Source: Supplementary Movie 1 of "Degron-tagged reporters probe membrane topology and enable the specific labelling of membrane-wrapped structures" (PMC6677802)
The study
The authors attach degrons, short tags that can mark a protein for destruction, to fluorescent reporters in C. elegans embryos and mammalian cells, and ask whether this helps to observe particular membranes and compartments in living cells.

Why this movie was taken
It follows a degron-tagged membrane reporter in living C. elegans embryos (strain WEH260) with and without a gene knockdown. Cyan shows mCh::PH::ZF1: mCherry joined to the PH domain of PLC1∂1, which binds lipids of the plasma membrane, and to the ZF1 degron. ZF1 is recognised by the ubiquitin ligase adaptor ZIF-1, which embryonic cells can make during development. Left panel: untreated control. Right panel: tat-5(RNAi), knockdown of a lipid flippase that earlier work linked to vesicle budding from the plasma membrane. Anterior is left, dorsal is up. Z-stacks were taken every minute and several planes are projected; the printed clock (h:min:s) runs from 0:00:00 to 1:30:00. Scale bar 20 µm.

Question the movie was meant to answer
Where is the reporter's fluorescence over time in the developing embryo, and does it differ between control and tat-5(RNAi)?

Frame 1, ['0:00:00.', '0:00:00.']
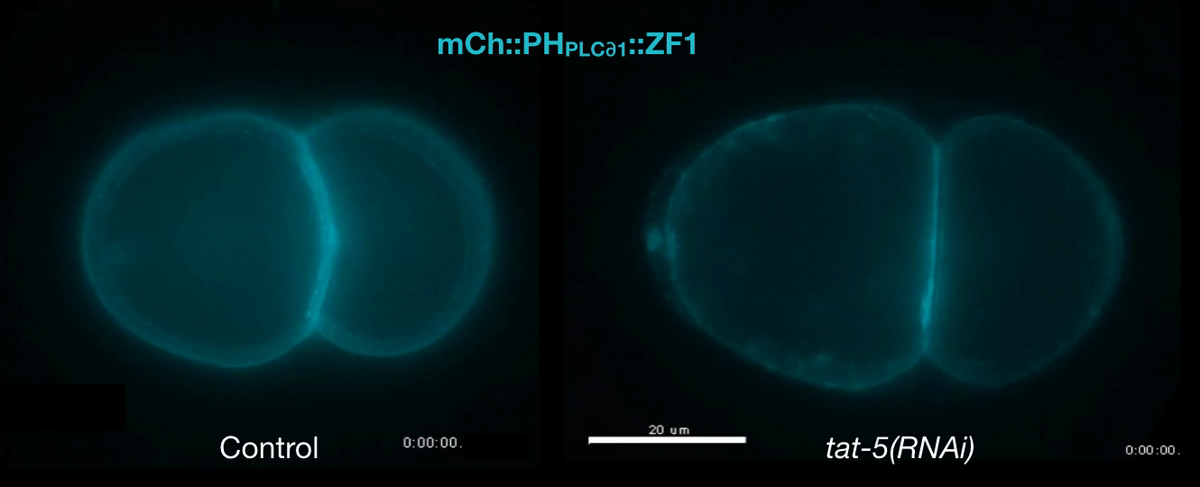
Both embryos are at the two-cell stage: the zygote has divided unequally into a larger anterior cell, AB, and a smaller posterior germline cell, P1. The mCh::PH::ZF1 reporter binds the phosphoinositide PI(4,5)P2 on the cytosolic face of the plasma membrane, so it outlines both cells and is strongest at the AB–P1 contact, where two membranes lie back to back. No cell has visibly lost it yet. In other work, ZIF-1 begins acting in somatic cells a division or so later, linking ZF1 proteins to a ubiquitin ligase for proteasomal destruction, while the germline lineage is spared for longer. That machinery is cytosolic, so reporter enclosed in a vesicle already released from the cell should be out of reach and persist as the cell's own label fades.

TAT-5 is thought to keep phosphatidylethanolamine in the inner leaflet and restrain outward budding. Already, the tat-5(RNAi) embryo carries uneven patches along AB's outer surface, a thickened stretch in the cell contact and a bright body at the anterior tip, whereas the control's outline is smoother. The patches probably include budded vesicles, but membrane folds could look alike, and the anterior body may be a polar body. Degradation should help separate these possibilities.

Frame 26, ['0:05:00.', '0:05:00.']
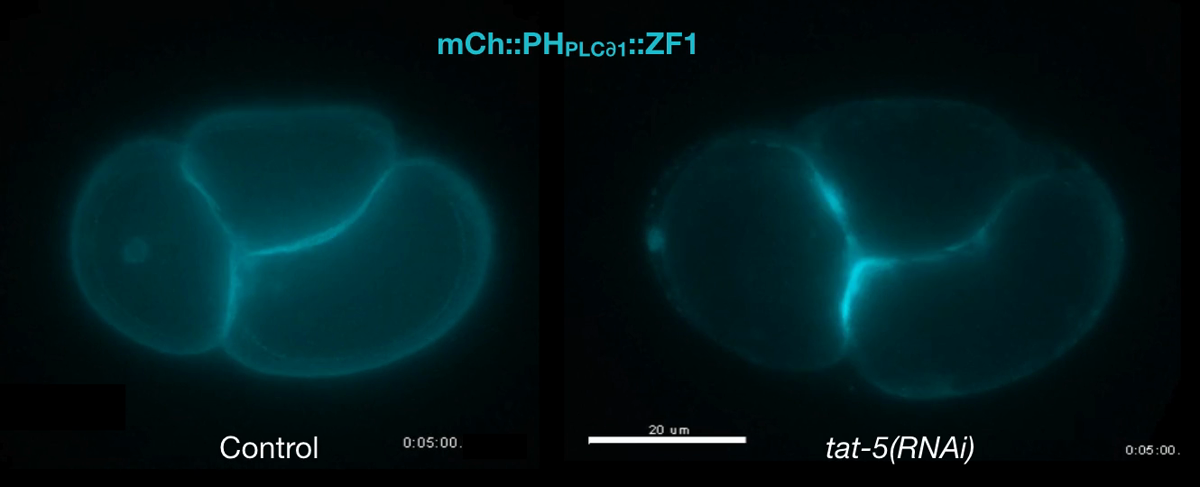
AB has divided in both embryos, giving anterior ABa and dorsal ABp, while P1 is still undivided; AB normally divides about two minutes ahead. The old AB–P1 contact stays upright until about 2 min and then tilts, probably as AB's elongating spindle skews within the confining eggshell. A furrow cuts in from the dorsal side by 4 min, and new membrane separates the daughters by 5 min. TAT-5 depletion therefore has not blocked this cytokinesis.

In tat-5(RNAi), AB's surface patches thin out as bright material gathers at the furrow and thickens the contact with P1, ending between ABa, ABp and P1. Cortical flow and furrowing probably sweep it there; budded vesicles trapped between cells would fit, but so would folded membrane. The control's contacts stay thinner and more even, and all three cells keep their reporter, so ZF1 degradation is not yet evident. The tat-5(RNAi) anterior body stays put through division, favouring a polar body; the control's small round body over ABa may be another.

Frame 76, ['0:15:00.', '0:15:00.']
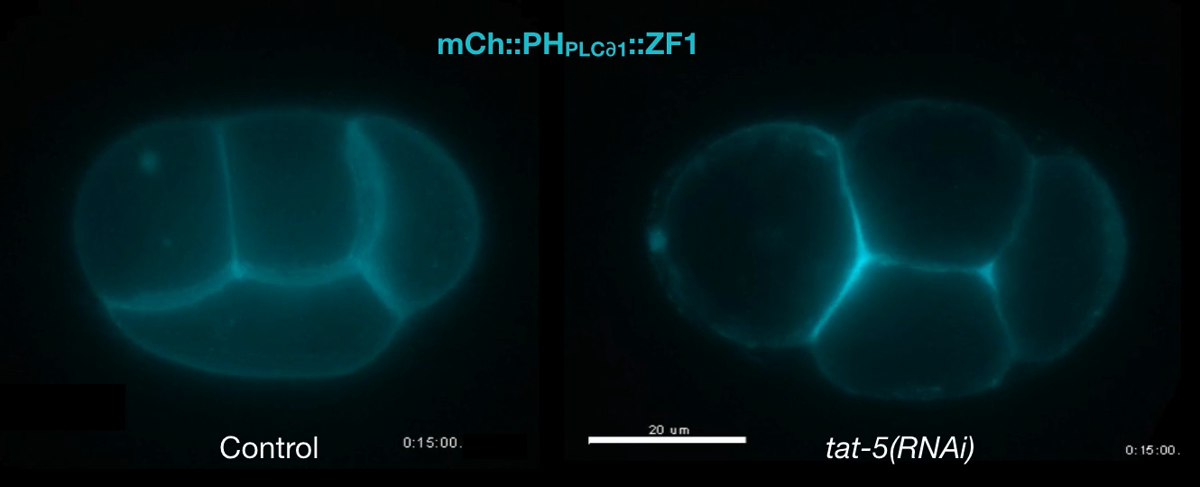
P1 has divided in both embryos by 6 min, giving ventral EMS and posterior germline P2, so early TAT-5 depletion has spared this division too. ABp now rests on EMS, in the usual four-cell diamond. From about 11 to 15 min the control cells pack more tightly: ABa spreads over EMS, and the dorsal notches between cells fill in. Interphase flattening and adhesion probably drive this, although a slight roll of the embryo could contribute, since its presumed polar body also shifts dorsally and the ABp–P2 contact broadens as if viewed obliquely.

Every control cell is still outlined, but ABa is already losing reporter. Its free surface and interior each dim by more than a quarter between 6 and 15 min, while the interiors of EMS and P2 change little. The decline starts before the apparent roll, so ZIF-1 probably begins working in AB daughters during this cell cycle.

In tat-5(RNAi), ABa's interior also darkens while the posterior stays level, which suggests degradation has begun there too. These cells stay rounder, with notches between them. Their thick ABa-side deposit thins into a line but stays concentrated at three-cell junctions, as expected if trapped vesicles spread along contacts or collect in corners. Weaker adhesion is possible but unproven.

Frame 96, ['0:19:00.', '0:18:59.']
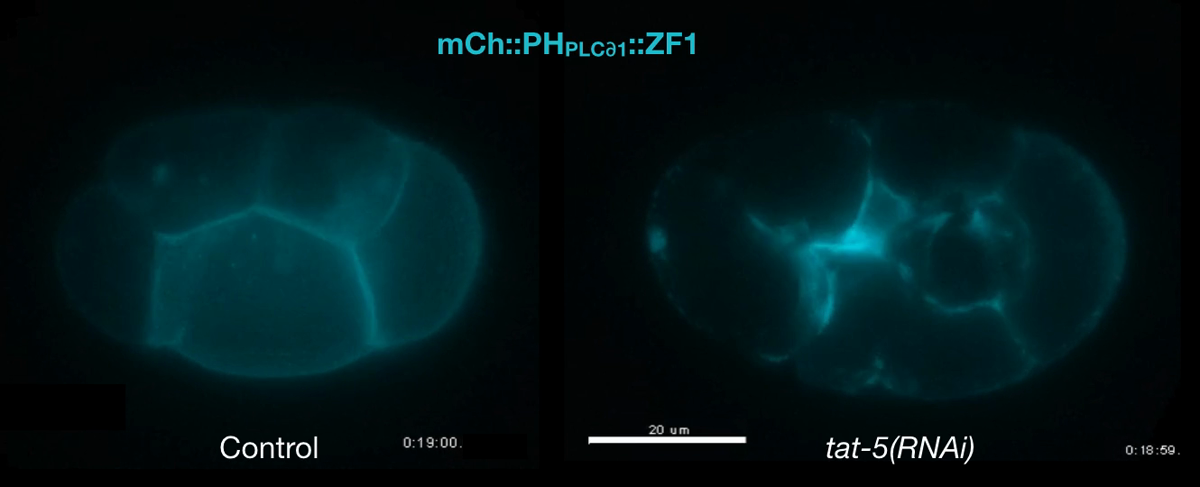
ABa and ABp divide almost together in both embryos from about 16 to 19 min, largely along the left–right axis. In the control, an ABa daughter pushes out at the anterior end, as expected when the skewing AB spindles set up left–right asymmetry, while EMS occupies more of the ventral view. In tat-5(RNAi), a furrow line crosses ABa by 18 min, and the rounded cell now outlined over the embryo's middle is probably an ABp daughter. A ventral notch in EMS may be its own furrow starting.

Reporter loss in the control's AB lineage is now obvious. The protruding ABa daughter's free surface is only about 40% as bright as P2's, whereas ABa's was about 70% at 15 min. This continues the decline of the previous cell cycle and fits ZIF-1 acting in AB descendants, though the new cell's depth could exaggerate the latest step. In tat-5(RNAi), AB outer surfaces dim too, yet the deposit between AB daughters and EMS persists and is drawn into sheets. Protected vesicles would explain this, but stacked membranes seen obliquely remain possible.

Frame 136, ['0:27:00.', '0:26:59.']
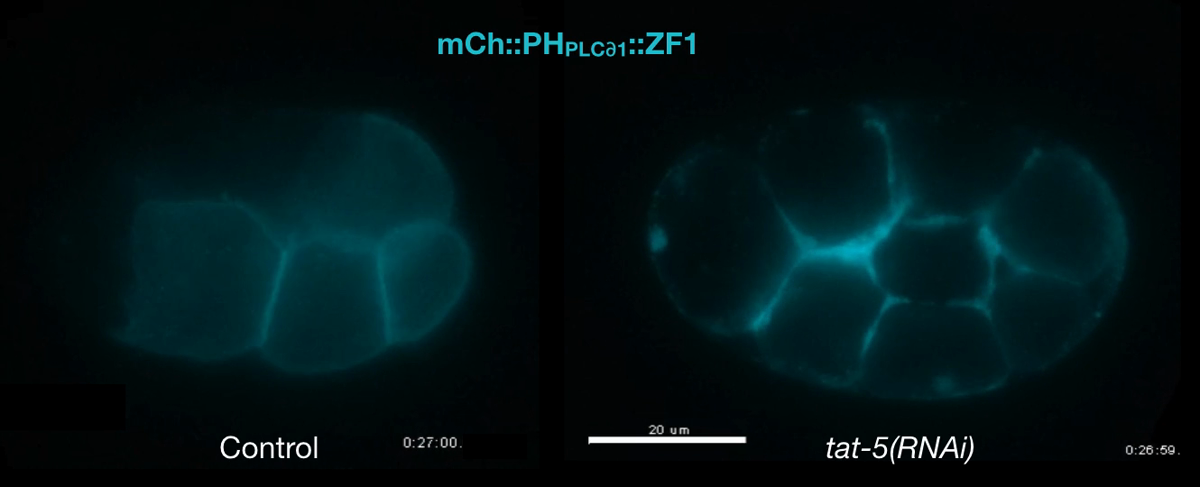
In the control, the AB lineage has now clearly lost its reporter. By 23 min its cells and their mutual contacts have nearly vanished, while EMS and P2 descendants remain visible. MS–E and E–P3 contacts stay bright, but the MS–AB edge has dimmed, as expected if only one of its two apposed membranes still carries mCh::PH::ZF1. Lineage-timed ZIF-1 degradation explains this better than cell depth alone.

EMS divides into anterior MS and posterior E between about 19 and 21 min in tat-5(RNAi), and between 21 and 23 min in the control. P2 then yields dorsal C and smaller P3, so both embryos reach the eight-cell stage.

In tat-5(RNAi), AB's free surfaces are faint, so degradation is probably working, yet contacts between AB descendants stay bright. After the shape changes of division, the central deposit settles into persistent sheets and corner pockets. Reporter in extracellular vesicles, out of the proteasome's reach, fits better than folded AB membrane; contributions from MS and E membranes remain possible along their borders.

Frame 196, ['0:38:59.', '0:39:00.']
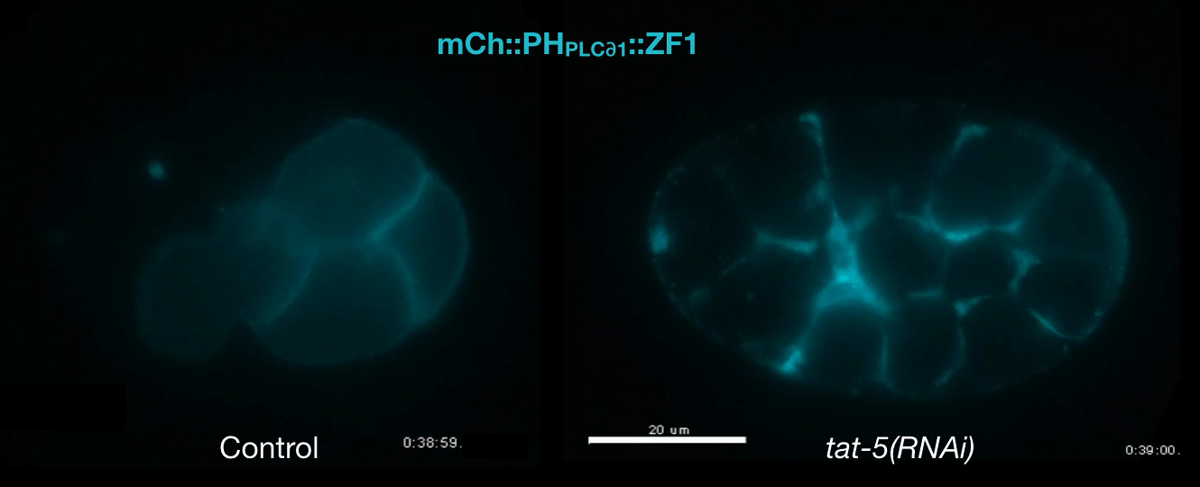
The control's loss of reporter is now spreading from the AB lineage to EMS descendants, as expected if ZIF-1 becomes active there later. MS fades first; its contact with E dulls while contacts among E, C and P3 stay brighter. MS stretches anteriorly by 31 min, rounds by 37 min, and by 39 min is notched as it divides, its anterior daughter dimmer than the rest. The small anterior-dorsal body, out of view among AB cells since about 20 min, reappears by 29 min and moves with them. It is probably the second polar body, which AB cells engulf at the two- to four-cell stage in other control embryos (PMC7385141); sealed off from their cytoplasm, it keeps its reporter, as predicted for released vesicles.

In tat-5(RNAi), AB descendants divide by 31 min, remoulding the central deposit from a bar into a textured wedge that then remains. Smaller posterior-ventral cells by 37 min probably reflect division of E or MS. Some thin contacts fade into gaps while corner pockets stay bright. This strengthens the case for extracellular vesicles protected from degradation, displaced by dividing cells but not cleared, although individual vesicles are unresolved.

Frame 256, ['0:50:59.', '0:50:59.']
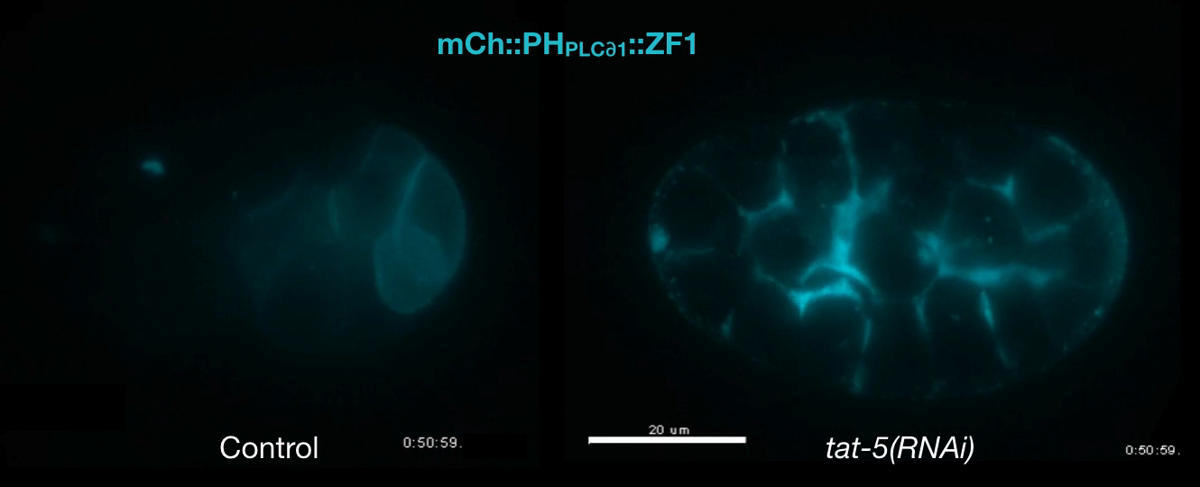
The control is now narrowing its reporter to the germline branch, as ZIF-1-driven loss reaches E and C. E is notched at 40 min and split by 41 min; C rounds at about the same time and pinches at 43 min. Their descendants fade to faint contours, while P3 rounds up at 47 min, furrows by 49 min and by 51 min yields a compact, bright ventral cell, probably P4, and its posterior sister D. P4 retaining most reporter fits the germline's known protection from ZIF-1, although its small size could concentrate the projected signal.

In tat-5(RNAi), the central deposit barely changes until 45 min, then is remoulded within about two minutes as neighbouring AB descendants apparently divide. Its wedge splits into curved sheets, and its ventral arm retracts by 49 min; posteriorly, material gathers into a bar and puncta begin to line the embryo's surface. Rounding and furrowing probably squeeze deposits into new gaps. The area of bright material also grows by about a quarter, mostly after 45 min. Deposits between dim cells are thus not being cleared on balance; denser packing or fresh budding from still-labelled cells could enlarge them, though focus or image scaling could contribute.

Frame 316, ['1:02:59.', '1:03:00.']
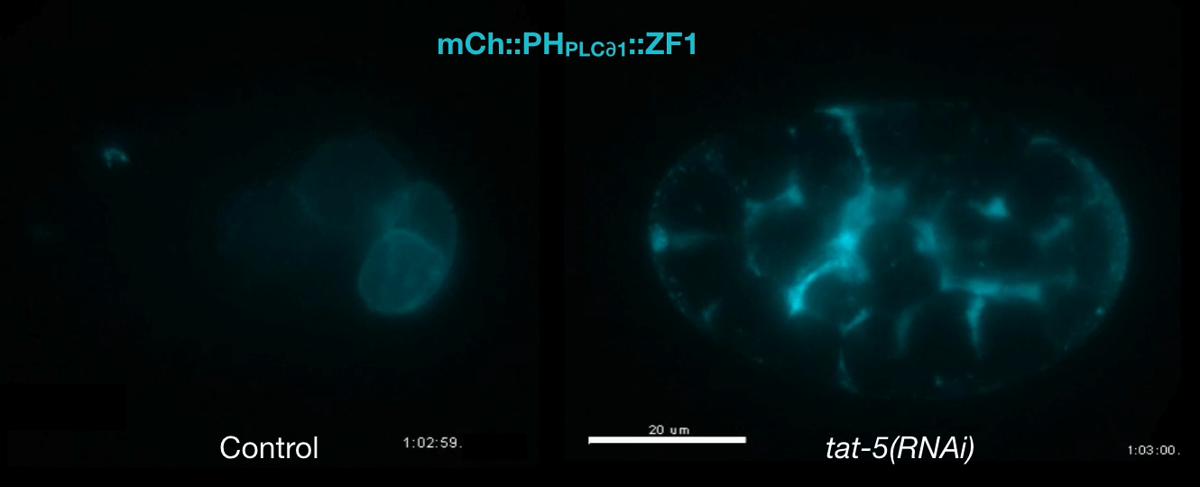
In the control, surviving reporter is now confined mostly to the germline end of the lineage. E descendants almost vanish and C descendants fade to weak, rounded contours. D, P4's somatic sister, keeps most of its outline, so its border with C dulls mainly because C's membrane is losing label, while the P4–D contact sharpens as P4 turns in the projection. ZIF-1-driven loss in D is at most slight about 12 minutes after its birth. The presumed second polar body stays bright but moves anteriorly, stretches into a rod and curls. If it has been engulfed by AB cells, as in other work, this may be its phagolysosome being drawn out, though pressure from unseen neighbours is possible.

In tat-5(RNAi), the central sheets merge between 51 and 55 min, probably as cells settle after division, then change slowly, arching around a ventral cell. Several thin contacts shorten or fade, while corner pockets and the posterior bar brighten, the dorsal contact looks increasingly beaded and puncta line the posterior surface. Loss of cellular reporter around clustered, protected vesicles fits this best, with possible further release; slight depth shifts could also break up contacts. No germline cell stands out as P4 does in the control.

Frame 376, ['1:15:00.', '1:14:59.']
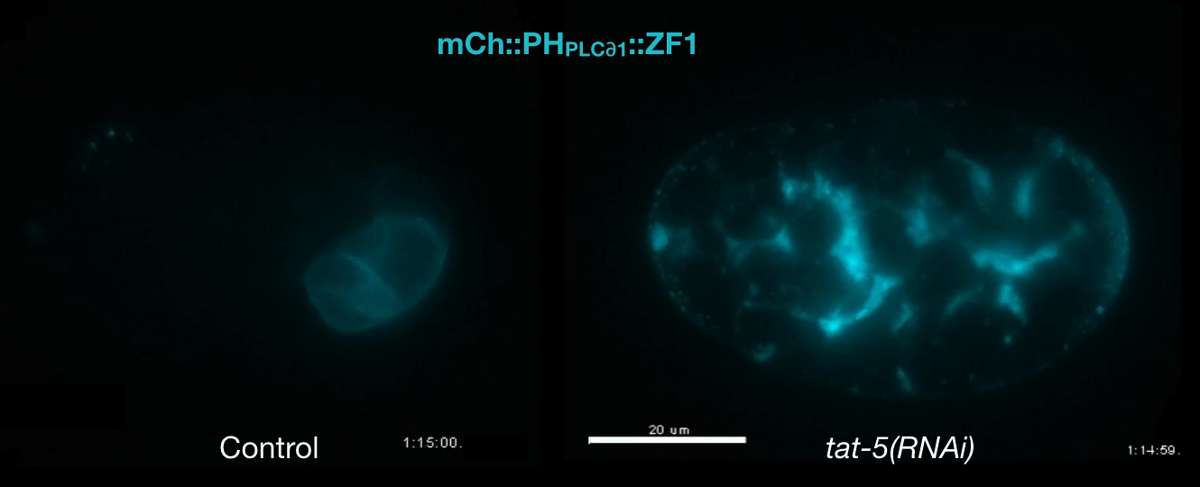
The control's germline end, P4 with its sister D, is now almost the only part still labelled. C's contours are lost by about 1:07, whereas D's outline holds steady through 1:15. The pair shifts anteriorly from 1:07 and P4 becomes angular, perhaps during gastrulation, squeezed by unlabelled neighbours. The presumed second polar body splits at 1:06–1:07 and has become scattered puncta by 1:15. In other work, AB cells engulf this corpse and phagolysosomes break down its membrane (PMC11581207), which would fit better than simple pushing. A fainter body at the anterior tip, probably the first polar body outside the cells, stays whole and in place.

In tat-5(RNAi), cell rearrangement again remoulds the deposit. From 1:07 to 1:09 a dark, probably AB-derived cell is ringed by the ventral arch; by 1:15 the lower sheet cups beneath it. From 1:09 to 1:11 the dorsal strand loses its surface end as material curls over another cell, probably during division. The posterior bar bends and branches. Sheets beside dark cells brighten further, and puncta line the periphery, consistent with protected vesicles being moved and perhaps added to rather than cleared, though focal shifts may contribute.

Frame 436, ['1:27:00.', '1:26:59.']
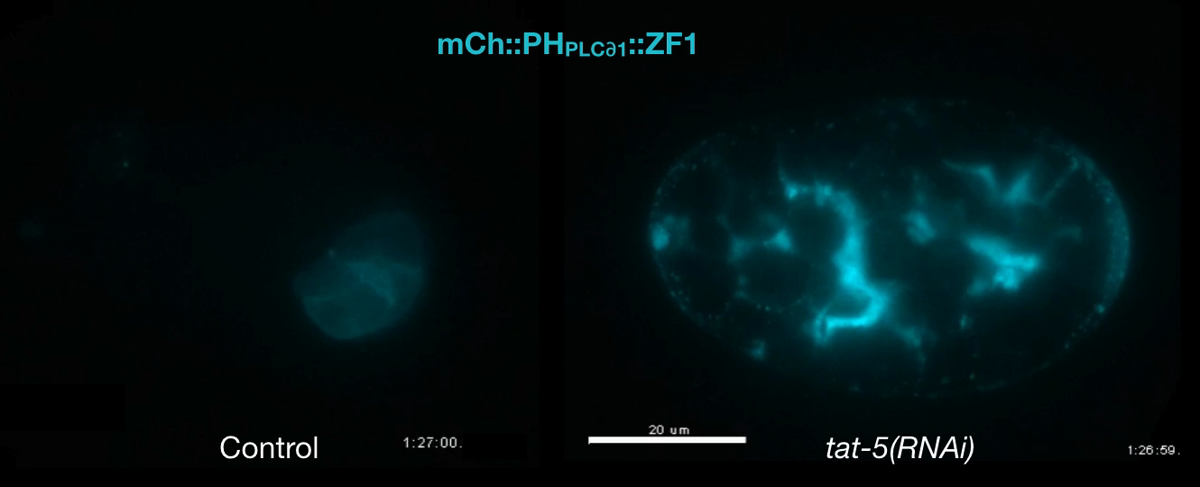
The control's reporter is now fading even at its last stronghold, the P4–D pair. The posterior-dorsal cell, probably D, rounds up at 1:19–1:20 and an arc crosses it at 1:21, leaving new internal lines across the pair by 1:23. D probably divides here, although tilting could also create the lines. The contour left dorsally, which had held steady until 1:18, is about 40% dimmer by 1:27, so ZIF-1 seems to take effect in D's descendants late. The ventral neighbour, probably P4, is indented from 1:20 to 1:23 and loses much less, about 15%. The polar body puncta dwindle to about one, consistent with breakdown in phagolysosomes, or with some leaving the imaged depth.

In tat-5(RNAi), cells reshape the deposit without depleting it. The ventral cup fuses with the central sheet by 1:21. Posteriorly, a thin curved contact disappears by 1:23, and a clump detaches from the bar at 1:21, then rejoins it by 1:27. Neighbouring cells probably squeeze clustered vesicles from contact to contact. The deposit's bright area grows by roughly a tenth, so any engulfment is outpaced by continuing release or tighter packing; a modest change in focus or image scaling could also raise it.

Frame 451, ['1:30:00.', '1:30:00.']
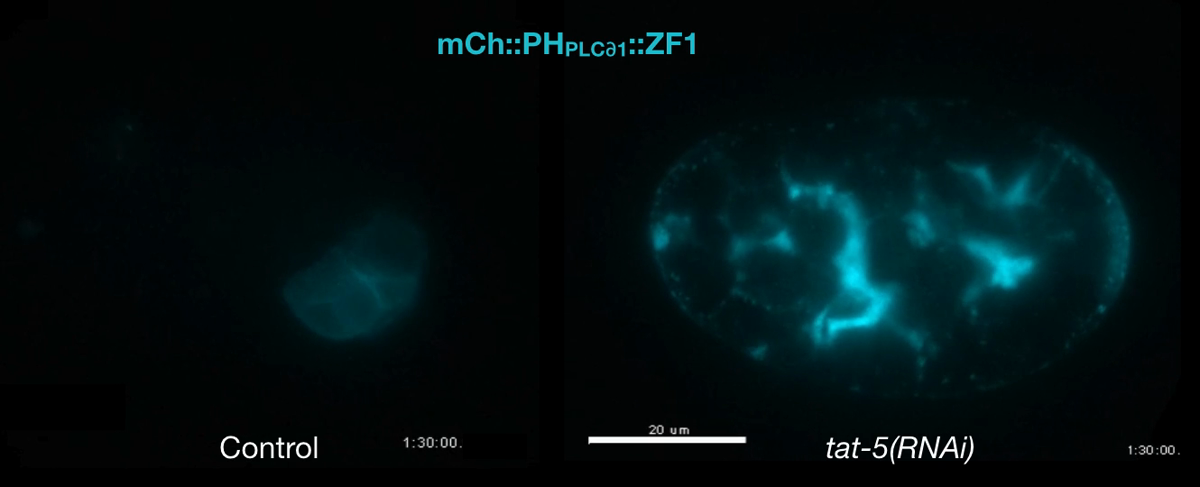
The control's last labelled group, around P4, is still being displaced while its reporter slowly fades. Between 1:27 and 1:30 its ventral cell, probably P4, pushes out anteriorly into a blunt point, most likely squeezed by gastrulating neighbours that have lost their label. The presumed D-derived contour dorsally dims further, while a short internal contact stays sharp, as expected where two labelled membranes still meet. Tilting could also sharpen that line, and I cannot tell whether P4 has divided.

In tat-5(RNAi), the deposit is almost static: the central sheet and ventral cup keep their form, and the posterior clump only becomes slightly more compact. Its neighbours are therefore probably between divisions, which fits the earlier pattern of remodelling in bursts.

By 90 minutes, control cells have destroyed nearly all accessible reporter outside the germline end. TAT-5-depleted embryos retain it between dark cells, best explained by released vesicles beyond the proteasome's reach, although single vesicles remain unresolved.

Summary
MCh::PH::ZF1 binds plasma-membrane lipid on the cytosolic side, so it outlines cells until ZIF-1 targets it for proteasomal destruction. In the control, loss follows lineage. All cells are labelled at first; ABa is measurably dimming between 6 and 15 min, AB descendants are clearly dim by 19 min and nearly dark by 23–27 min, MS fades by 39 min, and E and C fade between 41 and 67 min. By 75 min only the presumed P4–D pair stays outlined; D holds steady until about 78 min, then dims as it apparently divides, while P4 fades more slowly. Bleaching may add to the slow dimming, but does not explain the lineage order.

In tat-5(RNAi), the early divisions proceed and AB's free surfaces also dim, so degradation is probably working. Bright material nevertheless persists between cells. It gathers at AB's furrow by 5 min, forms sheets and corner pockets by 27 min, and is remoulded in bursts near divisions. From about 45 min it also increases: its bright area more than doubles between 30 and 90 min. Released vesicles, whose enclosed reporter the proteasome cannot reach, explain this best.

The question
The movie clearly answers where the fluorescence is and whether it differs. At 0:00 both embryos are outlined, although tat-5(RNAi) already has surface patches. By 19 min control AB cells are dim, and by 39 min they are dark while posterior cells remain outlined. At 1:15 and 1:30 the control keeps mainly one posterior group, whereas tat-5(RNAi) keeps thick sheets and clumps between dark cells and puncta around its periphery. Over the movie the control's total signal falls about fivefold, while the tat-5(RNAi) embryo's rises by roughly 40% between 30 and 90 min.

The cause is answered only partly. Vesicles are unresolved, there is one embryo per condition, and no non-degradable reporter is shown. Folded membrane or continuing release from labelled cells is not excluded. Part of the rise could come from focus or image scaling, since the stationary anterior body brightens by a similar fraction.

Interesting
First, the control contains two presumed polar bodies with different fates. A faint one stays at the anterior tip throughout, as expected of the first, outside the cells. The mobile anterior-dorsal one, probably the second, stretches after 50 min, splits at 1:06–1:07 and is scattered puncta by 1:15. The persistent tat-5(RNAi) tip body matches the first, so its survival alone shows no engulfment defect. In other work the second polar body is engulfed by the four-cell stage in controls but not by the 24-cell stage after tat-5 RNAi (PMC7385141); here it could be hidden among deposits. Confidence is moderate for breakup, low for a tat-5 effect. Histone and phagosome markers, with engulfment mutants, would test it.

Second, the tat-5(RNAi) deposit moves in bursts, notably at 45–47 min, and grows afterwards. Dividing neighbours may squeeze loosely held vesicles between contacts while labelled cells add more. Confidence is moderate for squeezing, low for addition. Photoconverting a patch while imaging spindles, with and without division arrest, would separate movement from new release.

Third, no bright P4 stands out in tat-5(RNAi). The cell could be masked, out of depth or misplaced, or could have lost reporter by budding or early degradation. Confidence is low. A P-granule marker, full stacks and zif-1 co-depletion could separate these explanations.

